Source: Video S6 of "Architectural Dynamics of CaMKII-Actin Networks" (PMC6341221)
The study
The authors mix purified actin filaments with the kinase CaMKII, which binds and cross-links actin, and use light and electron microscopy to examine how the networks are built and how they respond to calcium-calmodulin, crowding agents and myosin motors. There are no cells in this assay.

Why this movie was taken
It tests surface-bound motors, meant to mimic myosin tethered at the postsynaptic membrane. The coverslip carries a dense layer of randomly oriented heavy meromyosin (HMM, a myosin-II motor fragment), and ATP is added to power it. Filaments are actin stabilised and labelled with rhodamine-phalloidin, viewed by epifluorescence. Single filaments and bundles cannot be told apart at this resolution. One panel. The frames show red and grey layers plus a few small blue-green patches; their meaning is not stated (one layer may be a fixed reference image, but this is unsure). The CaMKII species, and whether calcium-calmodulin is present (the printed title is garbled), are also unsure. No clock or scale bar; frame interval not given.

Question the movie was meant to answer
How do actin filaments in a CaMKII-actin network behave on an HMM surface with ATP, and do different filaments behave differently?

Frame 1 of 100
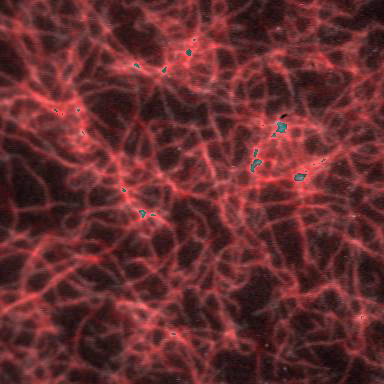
This is a minimal model of actin at the postsynaptic membrane: a CaMKII-actin network lying on a bed of surface-bound motors. CaMKII holoenzymes are multi-subunit, mostly twelve-subunit assemblies, so one can hold several filaments together; in other work, calcium-calmodulin loosens the β isoform's grip on actin. Each HMM keeps myosin's heads but lacks the tail needed to build thick filaments. With ATP, its heads walk toward a filament's barbed end, and because they are anchored, the filament should glide pointed end first. Filament polarity therefore sets direction, despite the randomly oriented motors. Phalloidin suppresses disassembly, so later changes should mostly reflect sliding, bending, breakage or detachment.

The test is whether cross-links hold against this pull. A free filament should glide, whereas a cross-linked one, or a mixed-polarity bundle pulled both ways, may stall, buckle or tear loose.

At the start, the actin forms a continuous mesh, with thin, curved strands and thicker, straighter ones, probably bundles, converging on dense nodes around open, actin-poor gaps. The network is thus connected but uneven. The bends could reflect motor forces or simply how the filaments settled; one frame cannot show which strands are moving. The patches at the brightest nodes may be detector saturation, not another component.

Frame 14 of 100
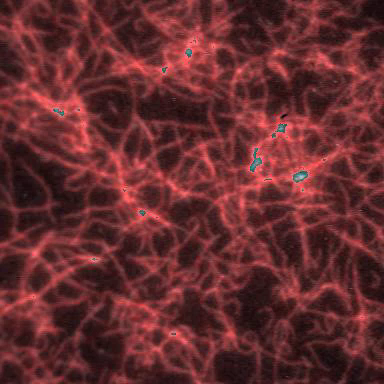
The motors are moving actin throughout the mesh, and some strands can be followed as they glide. In the open gap at the left edge, a curved strand slides along its own length: its upper free end retreats down the curve while its other end pushes out past the strand it crosses. The free end of that crossing strand withdraws toward the left edge instead. Neighbours moving different ways are what anchored HMM should produce, because each filament's polarity sets its path; if so, the retreating ends are probably barbed ends.

One layer of the picture has hardly changed since frame 1 and is probably a fixed reference, so only the other reports the actin now. In that layer the dense nodes persist as accumulations, but the filaments inside them rearrange about as much as those elsewhere. CaMKII may therefore keep regions together without locking each filament. Fine filaments leave the gap below the upper node, mostly early, and right of that node a strand shortens into a bright hook, perhaps bending where one end is held. The bright patches probably mark where the summed layers saturate, so their growth is weak evidence for actin gathering.

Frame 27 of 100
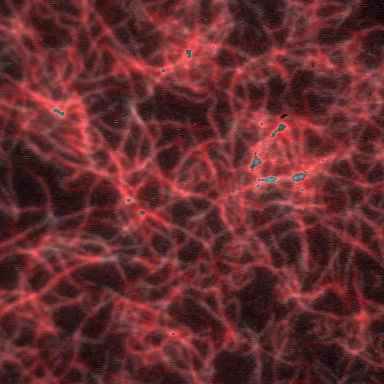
Gliding continues, and moving actin is now being collected into new bundles. In the left gap the curved strand keeps sliding along its own curve, its tail retreating steadily by about 0.4% of the field width per frame, while its front runs into a junction near the left edge that brightens. The strand it crosses keeps withdrawing the other way. Sustained one-way travel is what HMM should give; thermal motion would wander back and forth.

Below this gap, loose strands draw together into a nearly parallel array, and a short, bright segment within it slides toward the centre. A second short, straight bundle forms at the apex of the inverted V, and a bright line lengthens along the lower edge of the right-hand node. These bundles could arise when gliding filaments meet and CaMKII zips them together, though crowding and repeated collisions might align them without it.

The upper and right-hand nodes remain dense, but the foot of the thick diagonal trunk thins. The network therefore behaves less like a rigid scaffold than like a mesh that passes filaments along. It has not contracted as a whole.

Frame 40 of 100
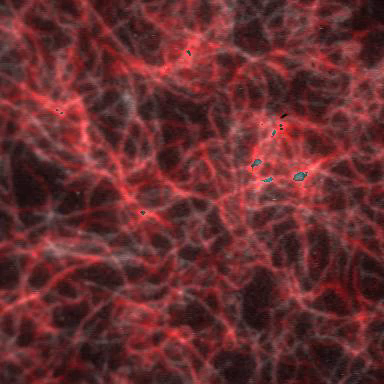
Gliding filaments feed new gathering points while the original pattern fades. The curved strand in the left gap runs almost completely into the junction near the left edge, which becomes a bright star with several short arms. Such a star suits filaments whose leading parts are caught together, perhaps by CaMKII, while the motors keep driving the rest inward.

The parallel array below the gap thickens and brightens, most strongly at its left end, and the short segment within it continues toward the centre. The bundle at the apex of the inverted V broadens and shifts toward the upper node as the legs bow apart. Right of the upper node, strands join in a bright Y-shaped junction. Meanwhile an area toward the lower right empties, so actin is being redistributed rather than simply lost.

The fixed reference still draws the nodes and trunk sharply, which makes them look more stable than they are; the upper node has begun to thin in the live layer. The bright patches shrink as live and reference actin stop coinciding, so this does not show that actin has left the right-hand node. Actin just below that node's left side is slightly denser than before.

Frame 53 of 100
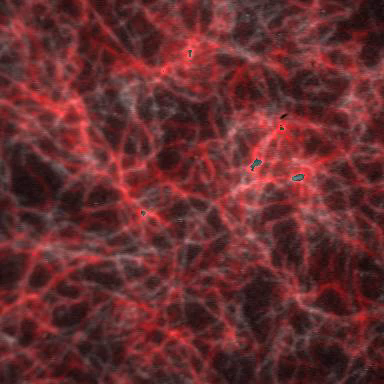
Actin is moving off the original nodes and condensing beside them. In the right-hand node it shifts to the lower-left edge, which becomes the densest part, and a second arm extends below its right side. The upper node thins, while the strand to its right thickens into a strong oblique bundle; the Y's upper branch breaks away and the loops beneath it fade. The actin at the apex of the inverted V gathers into a compact clump, still closer to the upper node.

Below the left gap, the broad parallel array narrows into one long cable that reaches farther toward the centre. Zipping by CaMKII would explain this narrowing, with HMM sliding filaments along one another until more links can form. The star near the left edge weakens, so not every gathering point lasts. The lower-right region clears further, and fine filaments drift back into the gap beside the inverted V.

Local condensation next to clearing is a form of small-scale contraction, even though the field as a whole does not shrink. Flow of filaments along their own polarity into places where they are caught would give the same picture, and the two cannot be separated here.

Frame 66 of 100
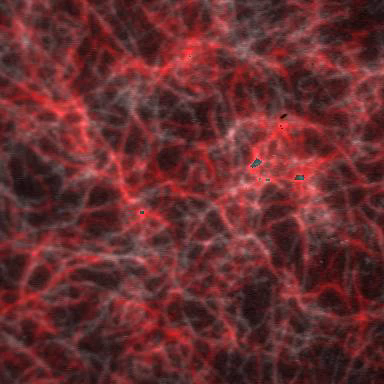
The network is building new structures away from its old ones. The cable below the left gap loses actin at its left end and gains it toward the centre, so material appears to travel along it, as expected if most of its filaments share a polarity. Right of the upper node the oblique bundle and its neighbours consolidate into a new star-shaped junction, while the upper node itself keeps thinning.

Left of the original trunk, a faint strand sharpens into a continuous J-shaped bow along the lower edge of the left gap, replacing the earlier star. Below the cable a side branch fades. Under the right-hand node another strand becomes a distinct arch, and the strand descending toward the lower right first sharpens into a continuous line, then thins. Smooth bows suit segments that HMM pushes sideways while CaMKII holds them at points; zippering or movement into focus could also make strands newly distinct.

The fixed reference still marks the trunk, but only thin live strands follow its old path. The motor work is thus producing local exchange and regathering, without field-wide contraction.

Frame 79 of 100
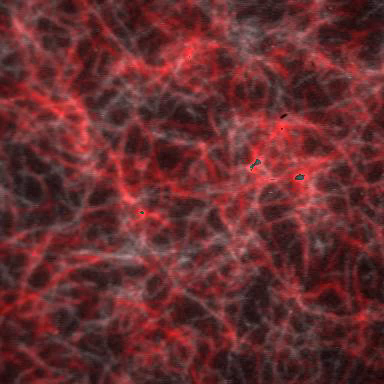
Actin now converges on a new dense focus beneath the foot of the old trunk, where the central end of the cable below the left gap keeps brightening. Strands from several directions meet there, and dense actin also spreads toward it from below the right-hand node, whose lower-left edge loses material. HMM probably delivers filaments along aligned tracks, and CaMKII could hold them where tracks of different polarity meet.

New links appear as others fail. An oblique strand sharpens between the inverted V and the right-hand node and persists through the interval. Within the thinned upper node, a short, straight bundle becomes brighter. The J-shaped bow at the left gap straightens along its lower arm, and fine loops spread inside the gap. The strand descending from the centre toward the lower right breaks into diffuse actin and short crossings, although the fixed reference still marks an older path there.

Thicker strands are therefore not exempt from rearrangement. Links that are sparse or slipping could explain their loss, while those at the new focus are probably reinforced as more filaments arrive. The rest of the field stays a connected mesh.

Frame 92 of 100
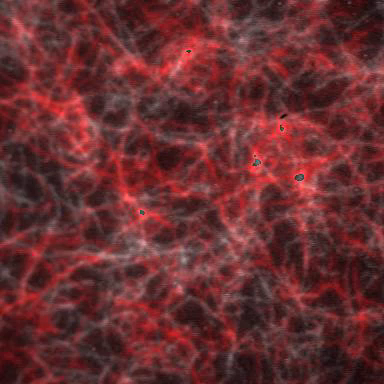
The new focus grows into a continuous belt of dense actin, running from the cable below the left gap across the lower centre to the underside of the right-hand node. The right-hand node's lower-left edge drains as the belt strengthens, so the densest actin has moved away from where it began. Filaments carried by HMM and retained by CaMKII would account for a structure that persists while its surroundings keep changing.

Fine connections remain short-lived. The J-shaped bow at the left gap breaks into crossing filaments. In the lower centre, a straight oblique strand gives way to an arch over an actin-poor gap, and faint filaments enter the neighbouring gap. HMM probably bows and slides such segments until a few attachments slip. By contrast, the oblique link beside the inverted V stays, and the short bundle in the upper node brightens further, so some bundles are more durable than their neighbours.

The whole field brightens by about 4% late in the interval, too evenly and abruptly for actin redistribution. That is enough to enlarge the bright patches, so their growth does not show actin returning to the old nodes.

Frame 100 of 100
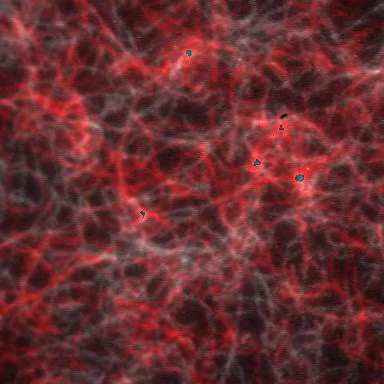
The network ends connected but thoroughly rebuilt, with its densest actin in the belt across the lower centre rather than in the original nodes. The belt, the oblique link beside the inverted V and the short bright bundle in the upper node all persist through this interval, and that bundle stays as bright as before or slightly brighter. These structures probably contain many aligned filaments, so losing a few CaMKII links would not undo them.

Around them the exchange continues. In the lower right, faint filaments become distinct, curved strands. One arm of the arch in the lower centre weakens, and a fine strand straightens from the trunk's old foot toward the oblique link. The left gap, nearly empty at the start, holds a fine mesh.

The turnover has not slowed during the movie, so the system shows no approach to a jammed or collapsed end state. Early lengthwise gliding and later gathering both suit HMM-driven transport restrained by cross-links. Without a CaMKII-free or ATP-free comparison on this surface, however, the restraint cannot be assigned to CaMKII, or all the movement to HMM.

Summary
Surface-anchored HMM heads should use ATP to push actin filaments pointed end first, while CaMKII, a multi-subunit cross-linker, ties filaments together. Each segment's motion then depends on its polarity and on how firmly it is tied. The picture combines live actin with a fixed reference that resembles an average of the early frames, so only the live layer shows what the actin does. At frame 1 it forms an uneven mesh of dense nodes, thick strands and fine filaments. In frames 1–37 a curved strand in the left gap glides along its own length, covering roughly a tenth of the field width, while the strand it crosses withdraws another way. Between frames 14 and 53 moving actin gathers into a cable below that gap, a star near the left edge and a clump at the apex of the inverted V, while the upper node thins and the lower right clears. From frame 66 the cable's actin shifts toward the centre, and by frame 92 a dense belt crosses the lower centre. By frame 100 the original layout is largely gone, but the mesh is still connected. The interval and scale are unknown, so times are frame numbers only.

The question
The movie answers this in part. Actin on the HMM surface keeps rearranging, and filaments do behave differently. Some strands glide steadily, in different directions; others bow, gather into bundles that last tens of frames, or appear and vanish. Early on, filaments in dense regions turn over about as much as those in sparse ones, and the original nodes do not last: the upper node thins and the densest actin moves to new places. The dense nodes are therefore not fixed anchors; the fixed reference makes them look so. I saw local gathering and clearing but no contraction of the whole field. Different polarity and uneven cross-linking would explain the variety. In the study's companion movie with free myosin filaments, actin without CaMKII was already in compact clumps, whereas the network with CaMKII stayed a fine mesh until calcium-calmodulin was added. Later work by the same group describes CaMKIIβ-actin networks as resilient and multivalent until calmodulin disassembles them for myosin remodelling (PMC11630639). The persistent mesh here is consistent with that, but this movie has no control without CaMKII or ATP.

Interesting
1. Two crossing strands in the left gap glide in different directions, one steadily at about 0.4% of the field width per frame. This is the movie's clearest sign of motor-driven, polarity-set motion. I am confident of the movement and fairly confident of the cause. Filaments with marked ends and an ATP-free control would test it.

2. The densest actin relocates from the original nodes to a belt across the lower centre. Gliding filaments may be delivered along aligned cables and caught there by CaMKII. I am confident of the redistribution and unsure of the mechanism. Sparsely labelled filaments with fluorescent CaMKII, with and without calcium-calmodulin, could reveal it.

3. Turnover is steady: actin patterns 13 frames apart are about equally alike throughout, and total signal does not fall. CaMKII may slow the motors without stopping them, so the network flows rather than jams or collapses. Confidence in that role is low; varying CaMKII concentration on the same HMM surface would show whether turnover scales with cross-linking.

